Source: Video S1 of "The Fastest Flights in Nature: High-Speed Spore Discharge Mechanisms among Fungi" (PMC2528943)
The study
The authors use ultra-high-speed video to film spore discharge in four fungi that grow on herbivore dung, in order to measure launch speed and acceleration directly and test models of air drag. They also analyse the chemistry of the expelled sap to estimate the pressure that drives discharge.

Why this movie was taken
It is the example recording for Ascobolus immersus, an ascomycete whose asci (fluid-filled, osmotically pressurised cells) each contain eight spores and are exposed on the surface of a gelatinous fruiting body. The fruiting bodies came from a cross of strains 18558 (+) and 18559 (−) on horse dung agar. Single greyscale panel filmed through a microscope; no fluorescent marker or dye is mentioned. 80 frames, 128 by 32 pixels, no printed clock or scale bar. The caption gives the rate as "1000,000 fps", probably a misprint for 100,000 fps (10 µs per frame), the rate given for this species in a figure; it is not stated whether all frames are consecutive.

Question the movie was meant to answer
How do the spores leave the ascus, in what form do they travel just after launch, and how fast do they move?

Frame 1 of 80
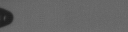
The dark, blunt dome is probably the tip of a ripe *Ascobolus immersus* ascus, projecting from the gelatinous fruiting body into open air. An ascus is a single cell that works as a water cannon: after meiosis and a mitosis it encloses eight spores in sap, and dissolved osmolytes draw in water until turgor stretches the elastic wall. In *Ascobolus* generally, the tip has a lid, the operculum, which gives way under this pressure; the wall then recoils and drives sap and spores out together. For a fungus living on dung, the shot has to carry spores through the still air near the surface and onto plants that a herbivore may eat.

In this frame the ascus is still intact and, by inference, pressurised. Its outline is smooth and convex, with no visible opening, and no spores or sap lie in the air ahead of it. Spores cannot be told apart inside, because the curved, fluid-filled cell bends transmitted light away and appears almost black; the pale central patch is probably light passing through it, not a spore. The recording will test whether the eight spores leave separately or as one sap-bound projectile, and how fast they travel against air drag.

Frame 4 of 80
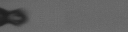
The ascus has fired. Its tip stayed still through three frames and then opened within a single frame step, as expected if the tip holds against turgor until it suddenly fails. A broad, rounded mass, probably spores wrapped in sap, is now pushing out and is still joined to the ascus by a waist. That waist lies slightly behind the former tip, so it is probably the rim of the opening, perhaps already drawn back as the stretched wall recoils. The mass swells again beyond it, suggesting that deformable contents are being squeezed through a tight mouth. No detached lid is visible.

The front has advanced about three-quarters of the visible ascus width and is smeared by its own motion. At 10 µs per frame, and guessing an ascus roughly 100 µm wide, that means several metres per second or more. The contents are leaving as one coherent body so far, but individual spores cannot be resolved; the pale core is probably light transmitted through the fluid.

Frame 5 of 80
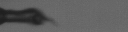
The ascus is still emptying, and its contents now form a continuous column: a swollen head followed by a narrower stalk that runs back into the mouth. The head is probably the leading spores bound in sap, with more sap and perhaps later spores behind, though no spore can be resolved. The pale core has lengthened with the column, as expected of light passing through a fluid cylinder.

The neck sits further back than before and the ascus beside it is slightly narrower. This supports the idea that the stretched wall is recoiling as turgor drops, squeezing the contents forward.

The head advanced by a little under one ascus width, or roughly 8 m/s with the same guessed 100 µm width and 10 µs interval. A thin, curved strand now reaches further ahead, off axis. It could be drawn-out sap or mucilage, or perhaps the operculum seen edge-on. Nothing has clearly detached.

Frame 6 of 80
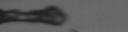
The ascus is still driving out one continuous jet, and the head has not separated from it. The head moved forward by about one ascus width, at least as far as in the previous step. That is roughly 10 m/s with the same guessed scale and interval, so air drag has not visibly slowed it while the ascus keeps pushing from behind. The ascus at the mouth is narrower again, as expected if its wall is still recoiling.

The stalk has lengthened and become uneven, with a slight bulge near the mouth, a constriction beyond it and a pale core broken into patches. This could mean that later spores are following in file within the sap, or that the liquid column is beginning to neck.

The thin strand has gone from the head, which is now blunt, and a small fragment lies ahead and to the side. It is probably that strand, now torn free: a scrap of sap or mucilage, or the operculum.

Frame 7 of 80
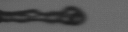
The ascus is still feeding an unbroken jet, and its contents are travelling as one train. The head advanced about as far as in the previous step, so it still shows no slowing, at roughly 10 m/s on the same guessed scale. The bulge that sat near the mouth and the constriction ahead of it moved forward by nearly the same distance, so both belong to the moving column and were not shaped by the rim at that moment. This part of the jet is barely stretching.

The bulge is lopsided, which fits a spore lying off-centre in the sap better than symmetrical necking, although a wavering liquid jet could look similar. The head is now rounder and more sharply set off from its stalk, probably because surface tension is gathering the sap. Its separate pale patches could mark several packed spores, but none is resolved.

The wider ascus tip is no longer visible, consistent with further recoil. The small fragment has also left view.

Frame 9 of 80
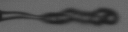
The spore train has now cleared the ascus, and only a narrow tail of apparently clear sap still joins the two. Spores probably fill the thick, lumpy front section, since the tail is smoother and more transparent. Still, no spore can be counted. Where the two parts meet, a neck has formed and thinned. It travels with the train, so it is not the rim of the mouth; it is probably where the sap is beginning to pinch off. The dark edge at the tail's base is probably the ascus mouth, and the narrowing stream there suggests that the opening is still contracting as pressure falls.

The train is shortening because its parts move at graded speeds. The head has begun to slow, its last two steps being about a seventh and a fifth shorter than the step before them. The off-centre bulge keeps its speed, and the rear advances about one and a half times as fast as the head. Surface tension, perhaps helped by stretchy mucilage between spores, would pull the two ends of a sap-bound mass together in this way. Later contents may also have left faster, but that alone would not hold the head back. Air drag cannot explain it: a body of this size and speed should lose well under one per cent of its speed in 10 µs.

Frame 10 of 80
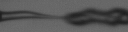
The spore train is close to pinching off from the ascus. The sap bridge has stretched into a thread with almost no visible core, while the tail behind it is still attached at the mouth and moves far more slowly. The sap near the ascus is therefore losing its drive as the fast train pulls away.

The train itself is still contracting along its whole length. Its rear end advanced about one and a half times as far as the pale patches in the head, with the off-centre bulge in between, and the rear is becoming blunt. The head slowed again while the rear kept its pace. Surface tension is probably pulling the ends together as sap drains from the neck, though later contents may also have left faster.

The lumps keep their order, so the contents are still travelling together. The leading edge has left view, and no individual spore can be counted.

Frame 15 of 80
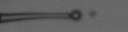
The ascus has released its spore train as one projectile, leaving slower sap behind. The bridge broke within one frame step, close to the train's blunt rear. That rear then left view still thick and unbroken, so the spores, if they fill it as I infer, travelled as a group at least this far.

Sap is still moving out of the ascus, but slowly, either under weak remaining pressure or coasting on its own momentum. The leftover thread beaded at its tip and shed a small droplet, which now travels at about one-sixth the speed of the train's rear. The stream behind it first ended bluntly, then gathered into a swelling bulb that advances slightly faster than the droplet. A spore could look like this ring with a bright centre, but the bulb grew from clear sap between frames, so it is probably a drop filled by surface tension. The dark constriction behind it suggests it may pinch off next. Turgor is probably almost spent, and this late sap adds nothing to the launched train.

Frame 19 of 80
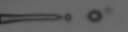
The ascus has no spores visibly left to fire, and its trailing sap is now breaking into drops by itself. The bulb kept swelling as sap fed in from the stream, and a small bead formed on the thread behind it. The thread then parted within one frame step, behind the bead. The bulb absorbed this short tail and is now slightly elongated along its path. This growth and merging favour a sap drop over a bare spore, though a spore hidden inside cannot be excluded.

One step later the stream's new tip also pinched off, as a smaller, slower drop. Its front was probably pulled back by surface tension after the first break, as in other liquid jets.

The bulb moved roughly a quarter faster than the droplet ahead until it broke free, narrowing the gap. The stream's base has hardly changed in width, so the ascus may still be leaking sap under weak residual pressure.

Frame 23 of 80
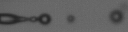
The ascus is no longer pushing sap out fast enough to extend its stream, and surface tension now pulls the remaining sap back toward the mouth. After the last drop broke off, the stream's tip rounded and retreated in every step, fastest in the first, gathering sap into a growing bulb. The column behind it is thinning into a beaded thread, still unbroken, while its base swells. The base may be receiving drained sap, residual outflow or both, so my earlier reading that leakage kept it wide is uncertain.

The large free drop alternately flattens and lengthens along its path, roughly once every three frames. Surface tension would make a low-viscosity drop ring like this after pinch-off; a rigid spore could not, so it is more likely mainly sap. It keeps a nearly constant speed and is gaining on the faint droplet, so drag has little visible effect over these few steps. The small drop travels at only about one-seventh of that speed, as expected from its origin in nearly stalled sap.

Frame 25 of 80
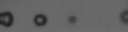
The ascus is now cut off from its last bulb of sap, which surface tension has thrown back toward the mouth. The beaded thread parted first near the stump of the stream, and the bulb absorbed the bead within the next step. The resulting round drop moves backward at roughly a quarter to a third of the large drop's forward speed. With no thread left to pull it, it is probably coasting on momentum gained while the column was retracting, and it may rejoin the sap at the mouth.

The stump's pointed end then snapped back and became blunt and flared, wider than the column behind it. Surface tension acting on a sharply curved tip would do this, so drained sap explains the swelling without strong outflow, though slight leakage remains possible.

The small drop drifts outward slowly, and the large drop is leaving view, briefly flattened along its path again. These motions follow the discharge and do not drive the spores.

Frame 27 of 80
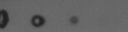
The ascus shows no renewed outflow; surface tension is drawing its last attached sap back toward the mouth. The flared stump retreats in both steps, more slowly in the second, and broadens into a squat cap, first rounded and then flattened along the jet axis. The sap was probably moving inward fast enough to pile up against fluid or the rim at the mouth and spread sideways. The mouth is out of view, so continued recoil of the ascus could also contribute.

The backward drop still coasts toward the mouth, at about a quarter of the large drop's forward speed, but the stump retreats at least as fast, so the gap has not closed and they have not rejoined. The drop lengthens along its path, flattens, then lengthens again, now slightly pointed on its trailing side, away from the mouth. This is a fluid drop ringing after absorbing the bead. It is nearly the same size as the large drop and swings at about the same pace, as the same sap under the same surface tension should.

The small drop keeps drifting outward, and the large one has left view.

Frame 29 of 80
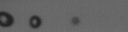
The sap at the mouth has reversed direction and now bulges outward, most simply because surface tension is making the flattened cap rebound. Its front barely advanced in the first step and moved about four times as far in the second, while the cap narrowed sideways and became a rounded, lopsided dome. Lengthening along the jet while narrowing across it is what a ringing fluid body does, so this outward motion does not require new pressure from the ascus. Still, the sap's base and the mouth are out of view, so a weak late outflow, or a body of sap that has come free, cannot be excluded.

The backward drop keeps coasting toward the mouth and ringing: its pointed end switches from the trailing to the leading side, then it flattens along its path. The gap ahead of it is now closing, mainly because the cap is advancing, so contact looks likely. The small drop still drifts outward steadily. No spore is visible.

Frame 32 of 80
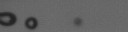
The ascus gives no sign of renewed firing: the sap bulging from the mouth has spent its outward momentum, as expected of a capillary rebound rather than a fresh pressure-driven jet. Its front made one large advance, then a step about a third as long, and then stopped. Meanwhile the dome stretched into a blunt finger, and in the last step its end began to round up and widen slightly, with a narrowing toward the mouth. Surface tension is probably pulling the finger back into a rounder shape. A brief, weak push from the ascus remains possible because the mouth is hidden.

The backward drop keeps coasting toward this sap and has halved the gap, which it now closes alone since the finger has stalled. It is drifting slightly off the finger's axis, so any contact may be off-centre. The drop lengthens along its path, then becomes nearly round; its ringing looks weaker, probably damped by the sap's viscosity. The small drop still drifts outward steadily, and no spore is visible.

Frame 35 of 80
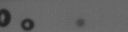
The ascus still shows no renewed outflow. Its rebounding sap has reversed again, because surface tension pulls the stretched finger back into a rounder body, which then overshoots. The front retreated about equally in the first two steps and half as far in the third, while the sap broadened across the jet by about a third into a flattened oval.

This completes roughly one oscillation since the flattened cap, in about eight frames. That is slower than either smaller drop's ringing, as expected of a larger fluid mass, and it strengthens the capillary explanation over a late push from the ascus. The oval narrows behind its widest part and moves toward the ascus and slightly sideways as a whole, so it may be a free drop or a bulb on a thin neck; its rear is hidden.

The backward drop coasts on, ringing weakly, but the retreat widened the gap overall, and their paths are diverging sideways. Contact is therefore less imminent than I suggested. The small drop still drifts outward.

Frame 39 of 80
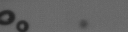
The ascus still shows no sign of firing, and its leftover sap has begun a second capillary rebound. The front paused for one step, then moved outward over three, fastest in the middle one, while the sap narrowed across the jet by nearly a fifth. This comes about eight frames after the first rebound began, so the repeat at the expected interval makes a fresh push from the ascus less likely. The new oval is tilted, perhaps because the sap was pulled or merged off-centre. It again narrows toward the ascus, but with its rear hidden it could be a free drop or a bulb still attached.

The backward drop keeps a steady speed and sideways drift, ringing only faintly. The gap has shrunk to a small fraction of its former size, mostly because the sap advanced, so I dismissed contact too readily. They have not touched, and the offset would make any collision glancing. The small drop still drifts outward at constant speed.

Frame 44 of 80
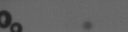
The ascus still shows no renewed firing, and surface tension has turned its leftover sap around again. The front stalled for one step and then retreated over four, fastest in the middle two and slowing in the last. Meanwhile the sap widened across the jet by about a fifth and lost its tilt. It is again flattened along the jet, about nine frames after the last such shape. The widening is smaller than the third seen in the previous cycle, so viscosity is probably damping the ringing. The sap has also begun to move back sideways, the opposite way to its earlier drift. A free body would not turn around by itself, so it may still be held at the mouth, although its changing tilt could shift its apparent centre. Its rounded outline curves inward toward the ascus on both sides, but the rear is hidden.

The backward drop keeps its speed and sideways drift, and now lies almost against this sap. The two outlines remain separate and no liquid bridge has formed, so fusion is not shown; a difference in depth could also keep them apart. The small drop drifts outward steadily, and no spore is visible.

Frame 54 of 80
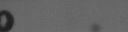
The leftover sap and the backward drop have now fused, so both were fluid and met in the same plane, which settles the depth doubt I raised. After contact, a liquid bridge joined them off-centre, and one frame step later its waist had largely filled to give a single slanted body. Surface tension drives this, because one larger drop has less surface than two. The drop's readiness to merge again argues against a bare spore, although a hidden one cannot be excluded.

The fused sap then rings strongly: it pulled into a blunt outward bulge, flattened along the jet into a tall oval, and is now rounding outward again. Fusion probably released surface energy that restarted the fading oscillation, so this motion needs no push from the ascus. During the bulge its outline flared toward the ascus, so the body may still be attached there, or this may be a passing lobe.

The small drop still drifts outward steadily.

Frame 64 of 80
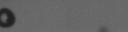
The ascus still shows no renewed outflow. Its leftover sap continues the slow swing started by the fusion: the tall oval rounded up and pushed its front outward until about frame 59, and the front has drawn back since. The body is still lengthening across the jet, so this swing has not reached its turning point. The outward half alone took about seven frames, against four or five before the fusion. Added sap should slow the ringing, though the small drop it gained would probably lengthen the cycle by only about a fifth, so the way the sap is held may also have changed.

The sap's long axis also tips one way, then the other, and back. The off-centre fusion probably set up this lopsided wobble. The whole body meanwhile swings sideways across the jet axis, away from the side where the drop struck. The merging drop carried momentum toward the mouth and toward that side. A free body should therefore have kept moving that way and sunk toward the mouth, but it has done neither. The sap is probably still held by liquid at the mouth, although its rear is partly hidden. Its clear core shows no spore-like body, only a small notch that could be an inclusion or an optical effect.

The small drop keeps its steady outward drift and is leaving view sideways.

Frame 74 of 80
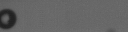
The ascus still shows no renewed outflow; its leftover sap turns and goes through another capillary swing. The sap kept lengthening across the jet and drawing its front back until frames 66-67. It then shortened by about an eighth and rounded up as its front moved outward until frame 73, and the front has just begun to ease back. This half-swing took about seven frames, and from one flattest shape to the next took about fourteen. The swing is about a quarter smaller than the retreat before it, as expected if viscosity is damping the motion. The long axis still tips from side to side, as it did after the off-centre fusion.

The sideways motion of the whole sap has also reversed: it stopped at about frames 66-67 and is now moving back across the jet axis. A drop in free flight cannot turn around like this within a few frames, and gravity or air drag would be far too weak. Something is pulling it back, most simply a liquid neck to the mouth hidden out of view, even though the visible outline looks nearly circular. The notch in its core persists and moves with the sap, so it is not a camera flaw. It could be an inclusion or refraction at the curved surface, but does not identify a spore.

The small drop, almost out of view, still drifts steadily outward.

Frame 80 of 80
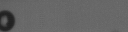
The ascus stays spent to the end of the recording, and its leftover sap goes through one more, weaker capillary swing. The sap's front drew back for about five frames, slowing until it stalled over the last two, while the body lengthened across the jet only in the later steps and by just a few percent. The retreat is about a third smaller than the outward swing before it, so viscosity is probably damping the motion. The sap meanwhile keeps swaying back toward the side where the drop struck, having turned around near frame 66. A slow sway of this kind fits sap still held by a hidden neck at the mouth better than a free drop, although the attachment itself is out of view. The notch persists without identifying a spore, and the small drop has almost left view.

Overall, the movie supports explosive opening of the ascus within one frame step, and a sap-bound train leaving at roughly 10 m/s on my guessed scale. The eight spores were never resolved, and the train left view too soon to test air drag. The later drops are slow residual sap, reshaped by surface tension.

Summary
An *Ascobolus immersus* ascus works as a single-cell water cannon: osmolytes draw in water, turgor stretches the wall, and opening of the tip lets the recoiling wall expel sap and spores. Times assume consecutive 10 µs frames. The ascus was still until about 20 µs, then opened within one frame step (frames 3-4). By 80 µs it had driven out a lumpy train, probably spores in sap, linked to the mouth by a clear sap tail while the tip narrowed. The sap bridge broke between 90 and 100 µs, and the train had left view by 120 µs.

Slower sap followed, and surface tension then took over. The sap shed droplets, and by 240 µs the last bulb had been thrown back toward the mouth (frame 25). The leftover sap retracted and rebounded repeatedly, then fused with that drop at about 440-450 µs. It kept ringing, more weakly, and swayed from side to side until 790 µs, probably still held at the hidden mouth. No renewed firing was seen.

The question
The movie answers this partly. Frames 4-10 show the contents leaving through the opened tip as one coherent, deformable train, and frames 10-12 show it separated from slower sap. It had not broken up before leaving view, which favours spores travelling together in sap over spores shot singly. In other ascomycetes both are described: spores forced out one by one in rapid succession, or all eight fired as a single mass (PMC9303868). Here individual spores, their number and a detached lid were never resolved.

The train moved about one ascus width per frame, or roughly 10 m/s if the ascus is 100 µm wide. With no scale bar, that is an order-of-magnitude estimate. The head slowed by about a quarter between frames 7 and 10, while the rear travelled up to one and a half times as fast, so the train was pulling itself shorter rather than being braked by air. Peak acceleration fell within one or two frame steps, and the flight was too short to test air drag.

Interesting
1. Ringing drops could supply the missing scale. Two free drops, seen whole, each ring about once every 3.3 frames. If the sap is water-like, that rate means drops about 50 µm across, an ascus about 80 µm wide where it enters view, and a train at roughly 8 m/s. Surface-tension control is fairly certain; the sap's surface tension and density are guesses. A calibrated recording with the same drops would give the surface tension, and their damping the viscosity.

2. The ascus leaves slow sap behind, and some of it probably stays attached. The leftover sap rings about half as fast as a free drop of its visible size should, every 8-9 frames before fusion and 13-14 after. Its sideways motion also reverses near frame 66, which a drop in free flight could not do. A hidden neck at the mouth explains both; this is likely but unseen. Some fluid may therefore add nothing to launch, perhaps because wall recoil ends before the ascus empties. A wider view of the mouth, with ascus volume before and after firing, would test it.

3. A strand ahead of the head became a small fragment (frames 5-6). It may be the operculum or torn mucilage; I am unsure which. Labelling the wall, or examining collected debris and spent tips, could distinguish them.

